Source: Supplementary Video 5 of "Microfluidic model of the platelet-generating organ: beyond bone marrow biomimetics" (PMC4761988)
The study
The authors perfuse cultured human megakaryocytes (the large cells from which platelets derive), grown from umbilical cord blood cells, through a PDMS microfluidic chip. Its channels contain a tilted hexagonal array of round pillars coated with von Willebrand factor (VWF), an adhesive protein. They study how the cells behave on the pillars under flow.

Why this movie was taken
It gives a wide view of many cells at once, complementing close-ups of single cells. It is a time-lapse of part of one channel seen from above, in a single greyscale panel; no fluorescent marker is described. The regularly spaced round objects are the pillars. The black arrow at top left gives the mean flow direction (left to right). Red transparent ellipses are added by the authors to point out events. The printed clock runs from 0 to 636 s over 319 frames (about 2 s per frame); how long perfusion had been running at 0 s is not stated. Scale bar 100 µm.

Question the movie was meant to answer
What do megakaryocytes at the pillars do over time under continuous flow, and how does this vary across the field?

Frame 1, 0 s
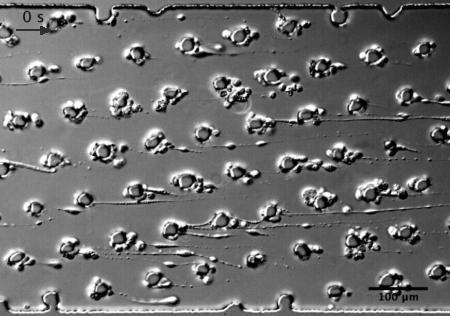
Megakaryocytes have been caught from the flow by the VWF-coated pillars, and some are already drawn out into proplatelet-like extensions, so the recording starts partway through the process. In marrow, these large polyploid cells push processes through sinusoid walls into the blood. Their internal membrane reserve supplies surface, microtubule sliding drives elongation, and blood shear helps pull the processes out and break them up into platelets and their precursors. Here the pillars stand in for the vessel wall: VWF should hold the cell, most likely through its receptor GPIb, while medium drags on whatever is free. The experiment asks whether anchored cells elongate, fragment and release under that drag, and how uniformly.

Nearly every pillar carries cells or lobed cell masses, often gathered on its downstream side, where they are partly sheltered. Many remain compact and rounded. Others trail thin shafts along the flow, some over 300 µm long, with swellings strung along them, as expected of proplatelets. A few strands reach neighbouring pillars, suggesting secondary attachment. The cells are therefore far from synchronous, perhaps because they differ in maturity, arrival time or local shear. One frame cannot show which strands are growing, or whether the swellings are platelet-sized units or larger cell bodies.

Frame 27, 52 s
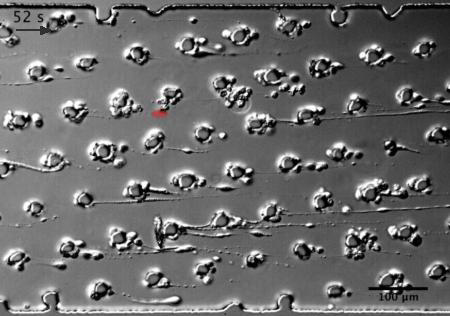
Flow is now both lengthening anchored processes and breaking them, while cells arrive at and leave the pillars. One beaded strand in mid-channel lost its middle swelling within about 8 s. Its downstream spindle lingered, creeping with the flow on a thin tail, and disappeared between 42 and 44 s; the upstream stub still holds. This stepwise loss suggests that thin shafts fail first, probably because tension concentrates there, and that secondary adhesion delays release. The authors' mark lies where a finer strand ran beneath a pillar's cluster: its leading bead, possibly of platelet size, crept about 8 µm and was lost between 14 and 16 s.

On the next row, a rounded cell lobe stretched within about 20 s into a tapered spindle, then advanced more slowly. Such speed suggests drag on pre-existing membrane reserve rather than microtubule-driven growth alone.

Attachment is also reversible: one cell moved along a pillar's side and then left, and a large granular mass rolled off another pillar between 46 and 52 s. Separately, a transverse mass was caught on a third pillar, farther upstream, at 48 s. Many long strands barely changed.

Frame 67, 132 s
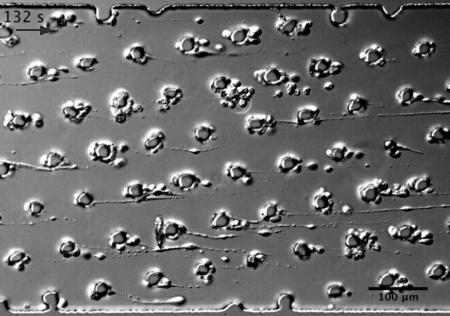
Tension keeps releasing proplatelets abruptly, while strands that hold stretch slowly. The thick strand bridging two pillars, attached beside the transverse mass, was intact at 66 s and gone by 78 s. Its thinner neighbour survived, so the pillar's cells did not fail together, and a second pillar contact did not secure the process. Whether the shaft snapped or its VWF contacts let go was not captured.

The mid-channel stub, by contrast, has lengthened: its swelling and tip moved downstream by roughly 10–20 µm in 80 s, a pace at which drag and microtubule sliding could both contribute. A mostly compact mass near the upper wall has also grown a fine tail, so new processes are still starting.

Rounded cells remain loosely held. A row of them stayed together until 118 s, then spread apart downstream by 132 s, and other cells gathered briefly on a pillar before leaving. The transverse mass has held throughout, so adhesion strength probably varies widely.

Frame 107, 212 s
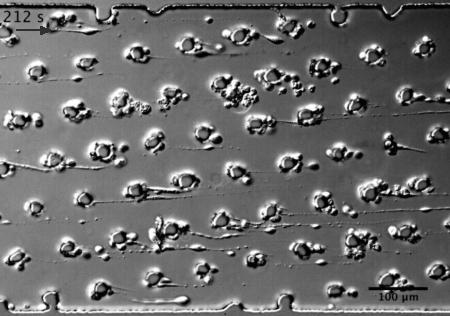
Drag is drawing anchored processes out at very different rates. A strand at the upstream edge, running past its pillar, has pushed its tip about 40 µm downstream in 80 s, fairly steadily. That is far faster than the roughly 1 µm/min usually quoted for proplatelets in static culture, so flow is probably pulling out membrane reserve. On other strands, swellings shifted by only about 10 µm or by as much as 40 µm, suggesting unequal tension or anchorage.

Compact cells deform more suddenly. At one pillar near the upper wall, a cell arrived at 192 s and was a tapered spindle by 194 s; a cell on another tapered downstream between 198 and 212 s. Elsewhere a lobe crept off its pillar, then advanced faster as a spindle on a strand, as if its adhesions were giving way.

The transverse mass holds and has gained a rounded cell alongside. Near the lower wall, the authors mark two small beads on a fine thread beside the shaft of a bulb-tipped process. The beads were lost between 190 and 192 s, probably as their thread broke, while the thicker shaft held and its bulb advanced only about 10 µm.

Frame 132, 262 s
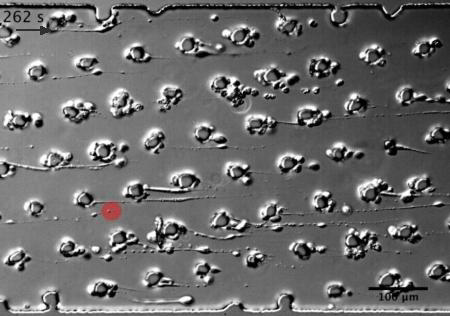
Flow is still shedding whole lobes abruptly while anchored processes creep. The tapered spindle near the upper wall, formed only shortly before 212 s, was gone by 218 s, so its stretching was probably the last stage of detachment rather than sustained proplatelet growth. Granular cells also left one pillar by 228 s, and a larger cluster thinned between 236 and 246 s, with rounded cells scattered just downstream. Such clusters seem held mainly by weak cell-cell or pillar contacts.

Anchored strands advanced but held. A second strand entering at the upstream edge, nearer the upper wall and bearing a spindle, moved this swelling about 35 µm in 50 s, to beside the next pillar's cells, whereas swellings on other strands moved only 10–25 µm, and the bulb-tipped process less than 10 µm.

The authors now mark the leading end of a faint beaded strand. Its beads advanced about 20 µm, far too slowly for free fragments, so an unresolved thread or surface contact probably restrains them.

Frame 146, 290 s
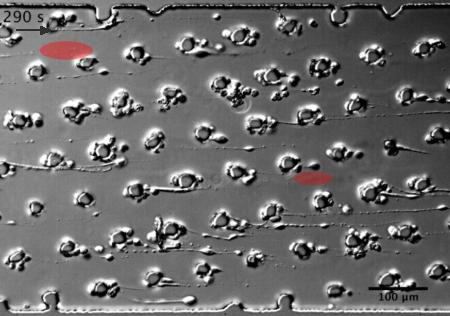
Flow has just torn away an entire anchored proplatelet-like process and the tips of two beaded strands. The shaft of roughly 200 µm, with its long tapered front, was still attached at 272 s and gone by 274 s, leaving no visible stub. An extra lobe had appeared beside its anchor at 272 s and left soon after it, so perhaps an arriving cell added drag or the cell body itself slid free; either would fit failure at the pillar rather than mid-shaft. The thick process on the next pillar held, so release again depends on each cell's own anchorage.

Smaller pieces came off within seconds of it. The leading bead the authors had marked crept a few micrometres further and vanished between 276 and 278 s, while the beads behind it stayed, as expected if the thread broke just upstream of the tip. Near the upper wall, the faint front beads of a strand were lost between 280 and 282 s, where a new mark appeared. Under the other new mark I can follow no strand.

Elongation remains uneven. A spindle-shaped swelling on a faint mid-channel strand advanced nearly 50 µm in 28 s, whereas the spindle-bearing upstream-edge strand gained only about 10 µm and the bulb-tipped process about 5 µm.

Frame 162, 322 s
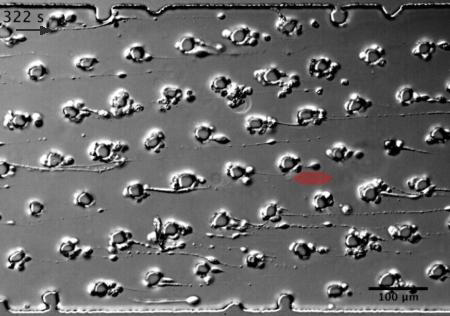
Anchored proplatelets are now being steered as well as stretched. The mid-channel strand beyond the transverse mass swung sideways between 308 and 310 s and now curves toward the opposite side of the next pillar. It probably crossed the dividing streamline after a slight shift of its support, showing how flexible these shafts are.

Just upstream, a rounded lobe left its pillar between 314 and 316 s, baring a thin beaded thread that already joined this pillar's cells to the transverse mass. The lobe was therefore shed rather than drawn into the thread, and the thread's survival suggests it has its own anchorage.

Elongation rates also change within single strands. The spindle on the upstream-edge strand sped up, gaining about 30 µm in 32 s, while the fast mid-channel spindle slowed to about 35–40 µm, so steadily accelerating failure of its shaft now looks less likely. Local flow around pillars may set these speeds. The bulb-tipped process gained only about 5–10 µm, and the thick process held.

Free cells crossed as blurred streaks at 296 s, confirming that the creeping swellings are restrained.

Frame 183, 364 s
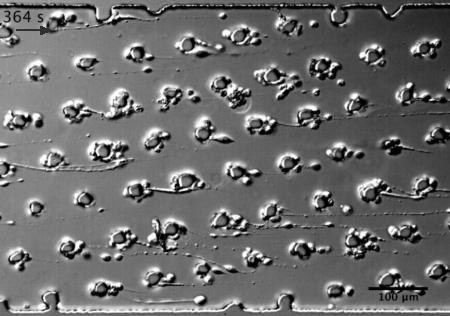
Flow has now released the fast mid-channel process. Its spindle swelling was still moving at about 1 µm/s, advancing roughly 20-25 µm by 344 s, but by 350 s it was gone along with the visible thread on both sides. It had not sped up beforehand, so a shaft or hidden anchor upstream probably failed suddenly rather than yielding progressively.

Other processes still hold and lengthen. The upstream-edge swelling gained about 40 µm in 42 s, the curved strand's swelling about 30 µm, and the bulb-tipped process about 10 µm. At the head of a faint thread leading toward the authors' mark, a rounded lobe slid about 15 µm off its pillar and tapered, so the cell body is probably now feeding into the strand.

Capture depends on what follows first contact. Two neighbouring pillars had each caught a rounded cell by 344 s, and both cells shifted downstream around their pillars. One was gone by 356 s, while the other remains, perhaps with stronger VWF contacts or better shelter among resident cells.

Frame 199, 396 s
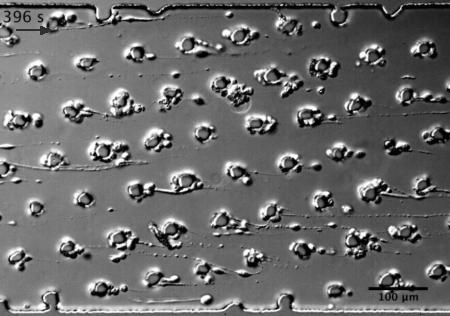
Flow is now removing several cells and one inter-pillar thread, while neighbouring anchored processes keep lengthening. A tapered spindle in mid-field kept its shape and position from 364 to 376 s, then was gone by 378 s, leaving its pillar nearly bare. Visible stretching therefore need not immediately precede release; its remaining adhesion probably failed suddenly. A fine thread spanning two pillars held until 386 s. By 388 s its span was empty, and a thin strand now trailed downstream from the second pillar. The thread therefore probably let go at its upstream end and was swept round, still held by the second pillar's contact.

A tapered lobe heading a faint thread disappeared by 370 s, yet the thread and a small bead remained. It was therefore probably not the thread's only anchor, which weakens my suggestion that the cell body was feeding the strand.

The transverse mass lost its companion cell by 380 s and then tilted, but held. The spindle on the upstream-edge strand nearer the upper wall gained almost 50 µm in 32 s. The tip of the other upstream-edge strand and the curved strand's swelling each advanced about 25 µm, the bulb-tipped process about 10 µm.

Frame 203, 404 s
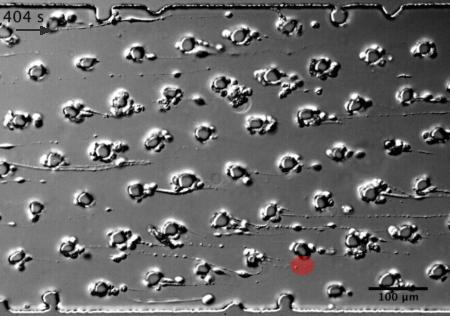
The cells mostly hold over these 8 s while flow delivers at least one new cell. A rounded cell appears on the side of a nearly bare pillar near the upstream edge between 402 and 404 s. Two seconds is too short to tell firm VWF adhesion from another fleeting stop.

Near the lower wall, a compact lobe lying behind its pillar has drawn out into a narrower form with a leading swelling above its thin thread, probably as drag began to deform it. Established processes only creep: the bulb-tipped one and the upstream-edge tip each gained about 3 µm, and the transverse mass still holds.

The authors now mark the leading beads of a faint strand, which barely advance. In flow that carries free cells past as streaks, these beads must be restrained, so they look like the end of a beaded proplatelet not yet released. Whether they are platelet-sized units cannot be judged here.

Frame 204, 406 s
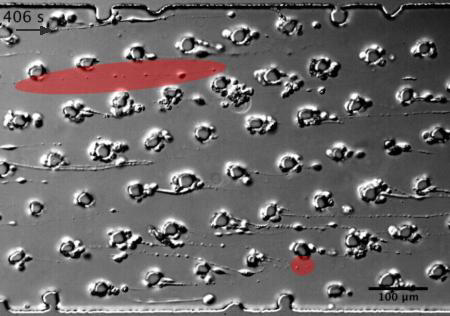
Flow is pulsing, and the anchored strands stretch and recoil with it. On a long beaded process in the authors' newly marked area, which includes the spindle-bearing upstream-edge strand, the leading bead advanced about 10 µm in 2 s, the spindle 8 µm and the rearmost followed bead 7 µm, all nearly in line. Such graded motion suggests that the beads share one thread restrained upstream, rather than drifting as separate fragments. But the same beads had slipped back by about 3–7 µm between 402 and 404 s, and a bead on a separate strand in the lower half of the channel slipped back and returned in the same frames. Much of the advance is therefore probably elastic stretch following a brief change in flow, not growth: such speeds are far beyond microtubule sliding, and a yielding anchor would not reset. The strand has not visibly broken.

The cell caught near the upstream edge by 404 s has already gone, so its contact with VWF was fleeting. Near the lower wall, the lobe's leading swelling has also disappeared while the thread remains. My reading of drag deforming a single lobe is therefore weaker: the swelling may have been a loosely attached cell sliding off.

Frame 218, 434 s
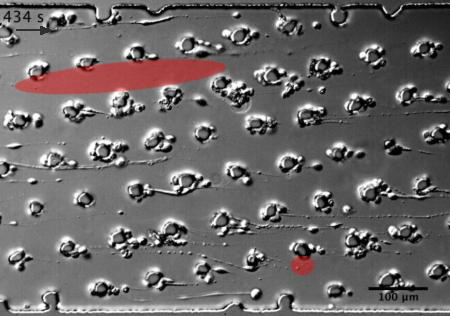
Flow has released the long beaded process the authors marked, while the bulb-tipped process near the lower wall begins to run away. The beaded strand's spindle was thrown back about 8 µm at 410 s and 7 µm at 414 s, advancing again each time, and all visible beads were gone between 418 and 420 s. A bead on a separate strand lower in the channel moved back and forth in step, so the flow itself was pulsing and the shafts recoiled elastically. Repeated loading may have weakened the strand, though this is a guess. Loss of the whole row suggests failure upstream, although the break was not captured.

The bulb, which had been creeping, advanced about 80 µm in 28 s: roughly 10 µm by 416 s, then several µm per second, with a jump of nearly 20 µm between 430 and 432 s. Its thick shaft moved downstream by a similar amount without lengthening much, so the yielding part probably lies upstream, in a thin tether or the anchored cell body. Being slower than free cells, it is probably still restrained. Meanwhile, the other upstream-edge strand's tip gained only about 25–30 µm, so this failure again looks local.

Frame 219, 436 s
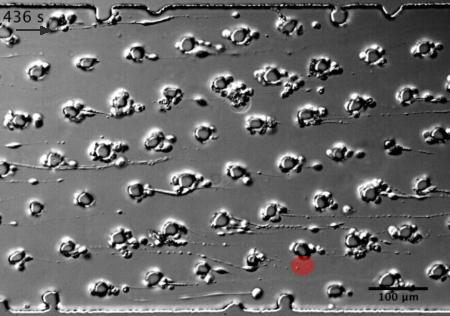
[clock 436 s] The anchored cells and processes essentially hold over these 2 s, and no new release or firm capture is visible. The bulb-tipped process near the lower wall advanced only about 2-3 µm, with its shaft still trailing straight behind it. That is no faster than the several µm per second it had just reached, and perhaps slower, and it is well below the speed of free cells. An upstream tether or a slipping anchor therefore probably still restrains it, and it has not yet been released.

The upstream-edge strand moved by about 1 µm at its tip, while its large swelling stayed beside the neighbouring pillar's cells. The transverse mass and thick process also hold. Where the authors' long mark has been lifted, the lane between the pillars shows no beaded strand, consistent with its complete loss by 420 s. A faint line trails from a lobe on one bordering pillar, but the mark overlapped it before, so I cannot say it is new.

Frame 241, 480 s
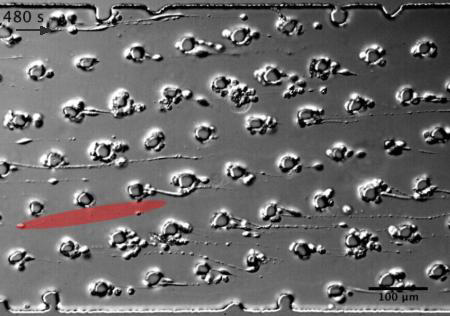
Flow has now freed the bulb-tipped process near the lower wall, and the next pillar probably recaptured it. Its bulb crept only about 10 µm by 444 s, ran about 24 µm further with its shaft by 448 s, and left its track by 450 s. In that frame the pillar about 100 µm downstream carried a rounded body of similar size and appearance, with a shaft-like thread trailing beyond it, and both persist. The process thus seems to have caught by its bulb and swung round with the flow, although I cannot prove it is the same one.

Near the upper wall, a shaft about 80 µm long appeared at one pillar between 460 and 464 s, and a round cell joined its upstream end by 470 s. Growth cannot be that fast: either a cell stretched on capture or an already elongated process lodged there.

The bead the authors had marked near a lower pillar was lost between 440 and 442 s. Anchored strands keep stretching. The upstream-edge tip gained about 50 µm while its large swelling stayed beside the neighbouring pillar, so elongation is concentrated beyond it, or the swelling is a separate cell lodged there. On a faint strand nearby, the leading bead advanced about 40 µm and the one behind about 33 µm, so the connecting thread is lengthening. The newly marked strand's bead gained about 30 µm.

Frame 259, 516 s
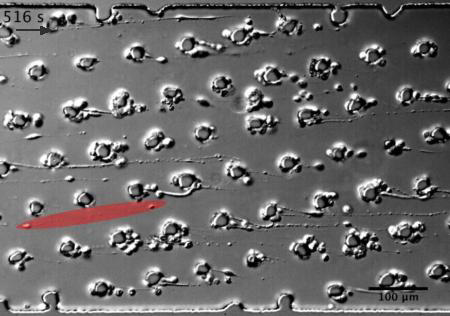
Flow is dislodging cells and strands at several pillars while anchored strands keep drawing out. Near the lower wall, the curved beaded strand failed at its upstream side: intact at 492 s, by 494 s it streamed downstream from the pillar it had curved toward, and by 498 s it was gone. Contact with a second pillar therefore delayed its release by only a few seconds. Near the upper wall, the newly lodged shaft and its round cell slid together by 486 s and were gone by 488 s.

In mid-channel, a large granular mass kept its place until 512 s, then by 516 s had left its support. A reshaped mass now sits about 20 µm downstream, near the next pillar, so it probably slid or rolled as a group; whether it will be recaptured is unclear.

The upstream-edge strand advanced its leading beads about 35 µm and its faint tip farther, and its formerly smoother leading part now appears as two thin, beaded lines. Stretching may be thinning it between swellings, or it may have branched or folded. In the marked strand, the leading bead gained about 25 µm but the rear one only about 10 µm, so if one thread joins them it is lengthening. A long shaft near the upper wall advanced 50–60 µm.

A granular cell captured by 486 s on a lower pillar appears still held, suggesting firmer adhesion than earlier fleeting stops.

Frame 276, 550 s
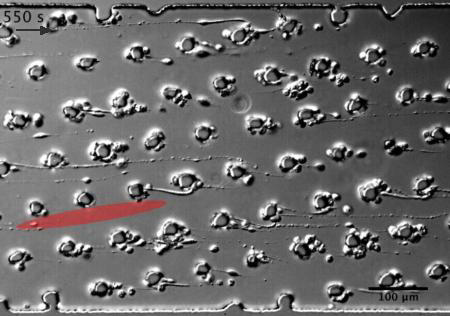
Flow is now hauling a loose train of megakaryocytes through the array while snapping off part of the marked strand. The large granular mass has advanced about 75 µm, with a small rounded cluster and two cells ahead moving nearly as far. All swung toward the same side between 532 and 538 s, and a fine beaded thread is visible along the leading part, so they are probably physically linked. They move much more slowly than free cells, suggesting tethering or surface contact, and the mass slows beside the next pillar's cells. It left behind only a faint ring outside the regular array, so its earlier support may not have been a standing pillar.

In the marked strand, the leading bead disappeared between 522 and 528 s, while the rear bead stayed and crept about 15 µm. The front portion was probably released.

Cells heading the thick process left by 528 s, but its curved shaft held. The upper-wall shaft advanced about 35 µm, and the upstream-edge strand's beaded front now passes the next pillar.

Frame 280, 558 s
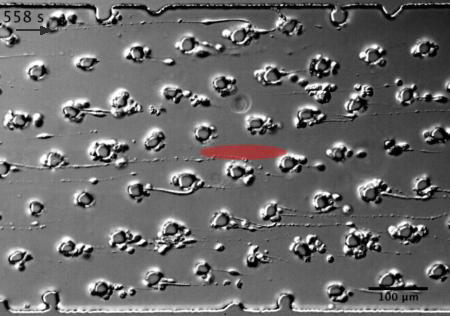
Flow is carrying the loose train of megakaryocytes into contact with the next pillars, where part of it may be recaptured. The granular mass advanced about 35–40 µm in uneven steps, with a faint thread trailing upstream. The small cluster ahead moved about as far and by 556 s lay against a pillar's side, where it remains. Stop-start travel at similar speeds supports tethering, though I cannot see a continuous link; two seconds of contact do not establish firm VWF adhesion.

On the row below, a tapered lobe slid about 30 µm along strands from its pillar and is now a thin spindle reaching the next, so drag is probably stretching it between supports. Farther upstream, a granular lobe separated from its pillar's cells and drifted slowly.

Beads along the front of the upstream-edge strand advanced at most about 10 µm, beside the newly marked lane, while the most advanced bead barely moved. Pillar contact may be restraining that front. The thick process holds.

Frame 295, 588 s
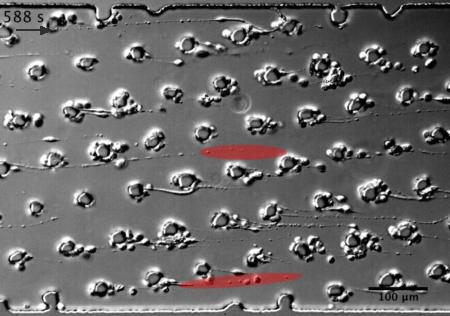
Flow has swung the megakaryocyte train sideways against another pillar, but a brief flow disturbance shows that an elastic tether still holds it. The granular mass barely moved until 570 s, then by 578 s had shifted across the channel to that pillar's downstream side. At 582 s it was blurred and displaced about 65 µm back upstream, and its companions were streaked upstream too; by 584 s all had returned. Free-ended cells near the lower wall also smeared back by about 10 µm in that frame while cells held on pillars kept their places, so the flow probably faltered and stretched threads recoiled. The contact with the pillar is therefore loose, and tethering upstream now looks likely.

Strands failed just before this. The upstream-edge strand's front beads swung into the marked lane by 572 s and most were gone by 576–578 s, but the shaft upstream remains, so probably the thin front broke while the anchor held. A neighbouring faint strand, closer to the lower wall, lost its spindle and leading bead together between 570 and 572 s.

Elsewhere, a lobe and rounded cell behind one pillar drew into a tapered process between about 568 and 584 s, as drag deformed or joined them. The thick process holds, and cells under the new lower mark crept roughly 30 µm, probably still restrained.

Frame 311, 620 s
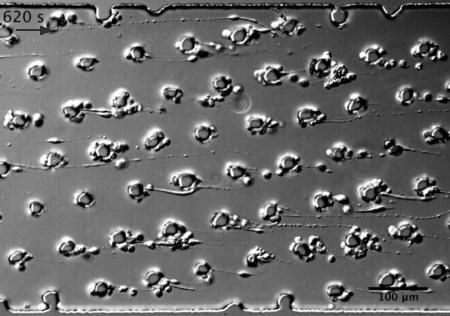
Flow has now swept away the cells under the lower mark while leaving the processes behind them anchored. The cells advanced about 25 µm by 604 s, then were gone by 610 s. A thin shaft persists on the upstream pillar, now lying nearer the lower wall, so the restraint probably failed beyond it. The neighbouring spindle crept less than 10 µm, showing again that release is local.

Near the upstream edge, a faint beaded strand ran downstream through 598 s and was lost by 604 s. Other cells are still being drawn out. Behind a pillar in the downstream half, a lobe became a long spindle that advanced roughly 50 µm, and cells on the row above stretched into a body with a long tail.

Stretching is not always productive. In mid-channel, an elongated lobe resolved into two rounded bodies by 604 s, and one then drifted toward the next pillar. It may have been two overlapping cells rather than a proplatelet. The recaptured granular mass and thick process hold.

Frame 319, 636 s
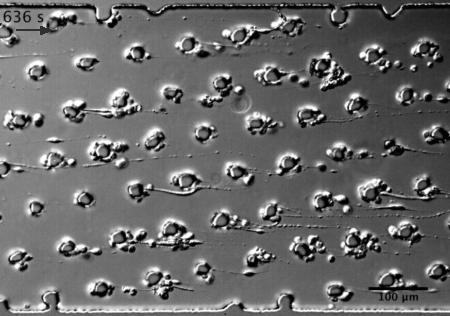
Flow has released another long process, while most anchored cells hold through the end of the recording. Near the upper wall, a strand of roughly 250 µm and its leading spindle were still present at 626 s and gone by 628 s, leaving cells on the pillar upstream. Two small beads on nearly the same line stayed to the end. They may belong to a second fine thread alongside or be an upstream remnant, so I cannot say whether the shaft snapped or its anchor let go.

Elsewhere drag only stretches or shifts cells. The long spindle in the downstream half advanced about 35 µm, fairly steadily, so it is probably still restrained; the spindle near the lower wall gained about 10 µm. The rounded mid-channel body is gone by 624 s, whereas a rounded cell now sits behind a pillar near the upstream edge. The granular mass tilts but holds, and the thick process remains.

Across the field, capture, elongation and release therefore continue side by side. Local adhesion and shear probably set each cell's fate, but functional platelet production cannot be judged here.

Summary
VWF-coated pillars hold megakaryocytes while flow drags on whatever is free, so each cell's fate depends on the balance between adhesion and drag. At 0 s the cells were already at different stages, from compact bodies to beaded, proplatelet-like strands about 300 µm long. Anchored processes usually crept for minutes and then disappeared within about 2 s. An inter-pillar strand was lost between 66 and 78 s, a whole process between 272 and 274 s, a spindle-bearing mid-channel strand between 346 and 348 s, and a long beaded strand between 418 and 420 s. Smaller losses, of one or a few beads, occurred at several of the authors' marks, as at 192, 278, 442 and 524 s. The bulb-tipped process near the lower wall crept until about 416 s, ran downstream, and was gone by 450 s. A process near the upper wall was lost between 626 and 628 s. Meanwhile, cells arrived, often for only seconds, and others slid away. A loosely joined cell mass left its place by 516 s, reached another pillar at 578 s, and recoiled upstream briefly at 582 s. The thick curved process held to 636 s.

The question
The movie answers this partly. Megakaryocytes attach, deform, elongate, release, and sometimes appear to reattach, all side by side. The 0, 290, 406, 516 and 636 s frames show compact cells, long strands and nearly bare pillars coexisting, while neighbouring processes have different fates. The variation looked local, from cell to cell and pillar to pillar; I saw no clear trend along or across the channel, but I did not count all events. Release is clearest around 272–274, 346–348, 418–420, 448–450 and 626–628 s. Breaks took different forms: single tip beads, the front part of a strand, or everything visible. In two strands, at 386–388 and 492–494 s, the upstream part gave way while a second pillar still held the rest. Most breaks themselves fall between frames. The movie does not show how long cells had been perfused, or whether released pieces are functional platelets.

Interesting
1. Release was often abrupt, without steady acceleration, and once took the whole visible process without leaving a stub (272–274 s). Failure of the anchor could explain that case, whereas losses that spared the beads or shaft behind them (276–278, 522–524, 572–578 s) fit breaks in thin threads. I am moderately confident. High-speed imaging with a membrane dye, varied VWF density and GPIb blockade would test it.

2. Strands behave elastically under pulsing flow. Beads on two widely separated strands slipped back and returned together by several µm around 404–414 s, and the cell mass was thrown about 65 µm upstream at 582 s and returned by 584 s. Yet over minutes strands lengthen irreversibly, for example about 40 µm in 80 s by 212 s, far faster than usually quoted for static culture. Flow may thus stretch shafts elastically while slowly drawing out membrane reserve. I am fairly confident about the recoil, less so about its source. Stopping flow deliberately, and inhibiting microtubules or dynein, would separate these.

3. Released material may be caught again: a body resembling the bulb, with a thread trailing beyond it, appeared on the next pillar at 450 s. Strands freed upstream also hung from a second pillar, one for only a few seconds from 494 s. Recapture could give a process a second round of stretching. Confidence is moderate for the bulb, and low that the cell mass adheres firmly to its last pillar, because it swung away and back. Sparse labelling and uncoated pillars would test identity and VWF dependence.

